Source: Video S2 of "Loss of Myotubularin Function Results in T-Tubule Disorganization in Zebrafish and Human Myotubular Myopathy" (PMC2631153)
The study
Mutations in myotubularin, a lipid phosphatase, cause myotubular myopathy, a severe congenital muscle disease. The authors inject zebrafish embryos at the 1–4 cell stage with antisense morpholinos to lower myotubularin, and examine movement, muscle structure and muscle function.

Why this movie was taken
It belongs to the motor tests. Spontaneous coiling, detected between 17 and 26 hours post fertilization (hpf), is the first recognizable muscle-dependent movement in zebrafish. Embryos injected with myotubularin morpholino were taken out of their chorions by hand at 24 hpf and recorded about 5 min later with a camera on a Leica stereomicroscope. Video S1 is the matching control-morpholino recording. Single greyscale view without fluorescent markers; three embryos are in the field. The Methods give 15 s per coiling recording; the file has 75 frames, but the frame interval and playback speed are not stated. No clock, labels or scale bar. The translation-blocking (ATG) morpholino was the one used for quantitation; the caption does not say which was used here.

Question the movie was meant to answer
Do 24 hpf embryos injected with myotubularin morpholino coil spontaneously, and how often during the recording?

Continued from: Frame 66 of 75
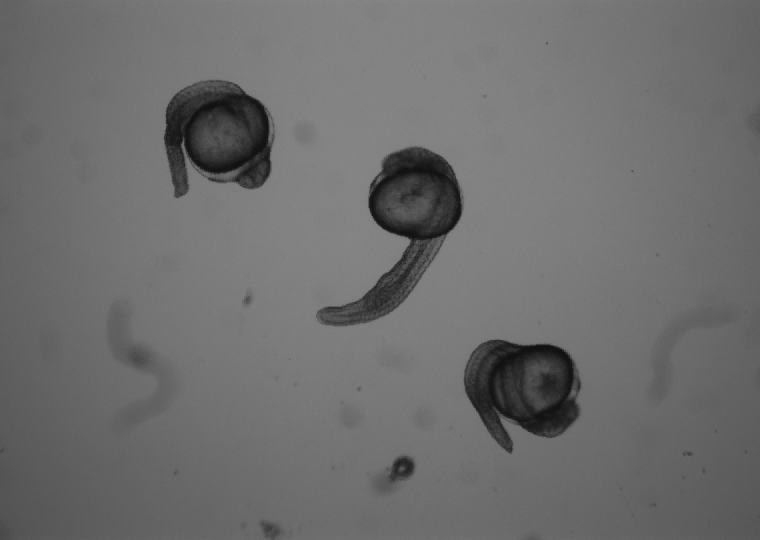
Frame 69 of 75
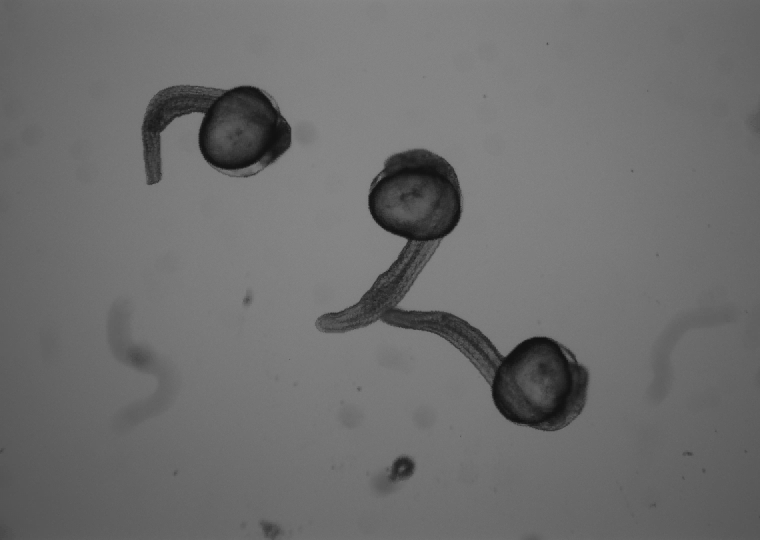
The muscle of the left and lowest embryos releases again, confirming the tenth and fourth coils. In both, the trailing tail first draws toward the yolk. The left embryo's anterior trunk then lifts away while its tail tip is still tucked in, and the trunk straightens further with a sharp bend left midway along the tail. Folding behind and opening in front at the same time fits a head-to-tail motor wave better than drag alone, though body roll may contribute.

The lowest embryo recovers sooner: its tail has swung out a frame after folding, and the mid-tail bend is nearly gone by the next. Although both coils began in the same frame, they end differently, so each spinal cord probably sets its own burst length; a common trigger for onset remains possible.

The lowest embryo's tail now reaches the centre embryo's tail, which shows no new coil. Contact is uncertain and a response may not have had time to develop.

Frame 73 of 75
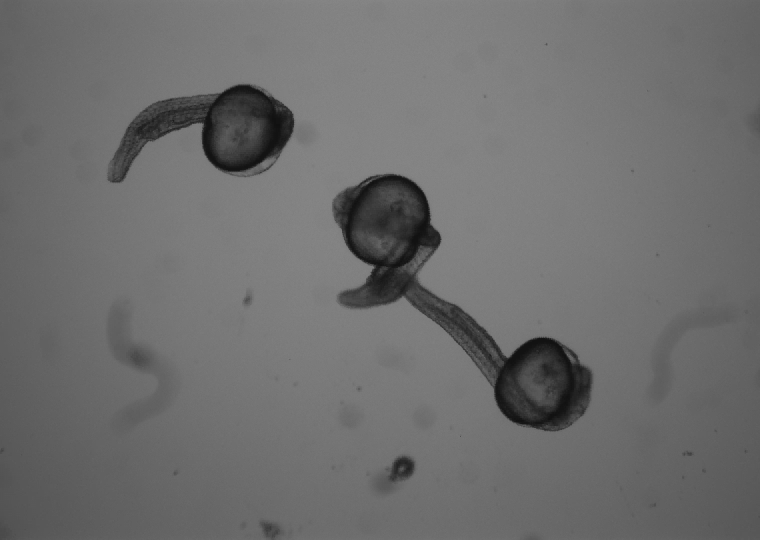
The centre embryo's spinal cord fires again, driving a fifth coil about eleven frames after its fourth began. After lying nearly still for several frames, in a single frame its head swings round the yolk and its trunk kinks sharply beside it while the tail still trails, again as if anterior muscle engages first. Its third and fourth coils wrapped the yolk instead, so the opposite flank may be shortening here, though body roll could also change the view. Release is not yet visible.

The lowest embryo's tail had overlapped the centre embryo's for about three frames, some 0.6 s if the file spans 15 s. A touch response would normally start sooner, so a spontaneous burst is likelier, but lingering contact cannot be excluded. The lowest embryo shifts slightly as its neighbour coils without bending itself, probably nudged by the tail or by moved water.

The left and lowest embryos' muscle finishes relaxing: their remaining tail bends open mostly in one frame, completing the tenth and fourth coils, and both then rest.

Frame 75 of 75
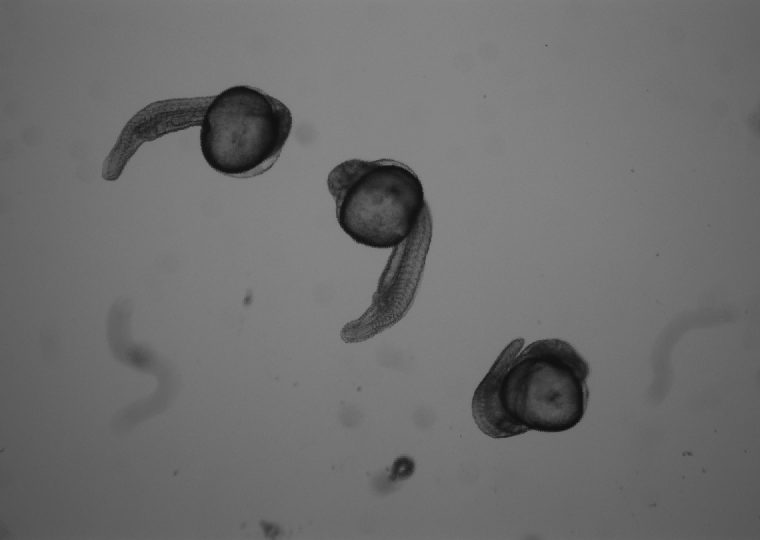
The lowest embryo's spinal cord drives a fifth coil while the centre embryo's muscle completes its own fifth. The centre embryo's tail folds tighter under the yolk, then springs open within one frame, segments side-on, so late in the recording its muscle still relaxes quickly.

The lowest embryo's head swings round and its trunk bends with the tail trailing; a frame later the tail wraps the yolk, again fitting a head-to-tail wave. It folds the same way as its first and third coils and opposite to its second and fourth, so all five alternate. Release is not recorded. This coil starts one frame after its neighbour's tail moved against it, so touch may have evoked it, though its last interval was similarly short. Three coils in this cluster make my idea of firing in pairs too narrow.

The left embryo rests. The left embryo started ten coils, the centre four and the lowest five; the left and centre embryos were each also releasing an earlier one at the start. If the file spans 15 s, the started coils are roughly 40, 16 and 20 per minute. Knockdown embryos clearly coil, but only the control recording can show whether their rate or strength is reduced.

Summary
Spontaneous coiling starts in the spinal cord. From other work, electrically coupled interneurons and motor neurons fire periodic bursts, acetylcholine excites muscle on one side, calcium release shortens it, and calcium reuptake lets the trunk spring back. All three myotubularin-morpholino embryos ran this cycle. Times assume that 75 frames span 15 s (0.2 s per frame), which is unconfirmed.

The left embryo was releasing a bend at frame 1, then started ten coils, with its longest rest from about frame 51 to 60. The centre embryo was also finishing a coil at frame 1, coiled again by frame 8, rested until a brief, incomplete movement at frame 41 (roughly 6 s), then coiled at frames 48, 62 and 73. The lowest embryo coiled at frames 16 and 23, rested until frame 60, then coiled at frames 66 and 74; the last coil had not released when recording ended. Completed coils released within a few frames, with no visible slowing over the recording, so repeated shortening and relaxation survive the knockdown here.

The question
Yes, these embryos coil spontaneously: the left, centre and lowest started ten, four and five coils, or roughly 40, 16 and 20 per minute if the file spans 15 s. Contraction is clear in frames 16, 24, 40, 62 and 75, and release in frames 18, 51 and 64.

The control recording (Video S1, also 75 frames and three embryos) shows much more coiling: the clearest embryo folds about 21 times, one every three to four frames with no long silence, and a second about 19 times; the third's blurred tail allows only a minimum of about 13. If the frame interval is the same, these morphants coil less often. Their in-plane folds are about as tight as the control's, so the clearest difference is how often they fire. Three embryos each cannot establish the size of the effect. At 15 s the clearest control would exceed the peak of about 1 per second reported elsewhere (PMC8492062), so the assumed timing may be wrong, or double coils raise the count. Knockdown level is not visible.

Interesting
First, long silences separate the coils of the centre and lowest embryos, yet each fold is strong. Weaker muscle alone would be expected to give shallower bends, so fewer spinal bursts, delayed development, or weak bursts that barely move the tail, as perhaps at frame 41, deserve testing. The pattern is clear but its cause is uncertain. Motor nerve recording with muscle calcium imaging in staged controls and morphants would separate these.

Second, the lowest embryo's five coils swing the tail alternately to opposite sides, and the left embryo's kinked and wrapped forms mostly alternate, broken at its second and third and at its eighth and ninth. Double coils using both sides are known at this age (PMC8492062); moderate confidence for the lowest embryo and low for the left, because the body rolls. Filming embryos held by the head, dorsal side up, would show the flanks, and blocking glutamate or glycine receptors would test the circuit.

Third, the trunk often bends before the tail and straightens before it (frames 18, 30, 40, 64, 69). Motor drive may travel head to tail; moderately sure, since drag and body roll contribute. High-speed filming with calcium imaging along the segments would test it.

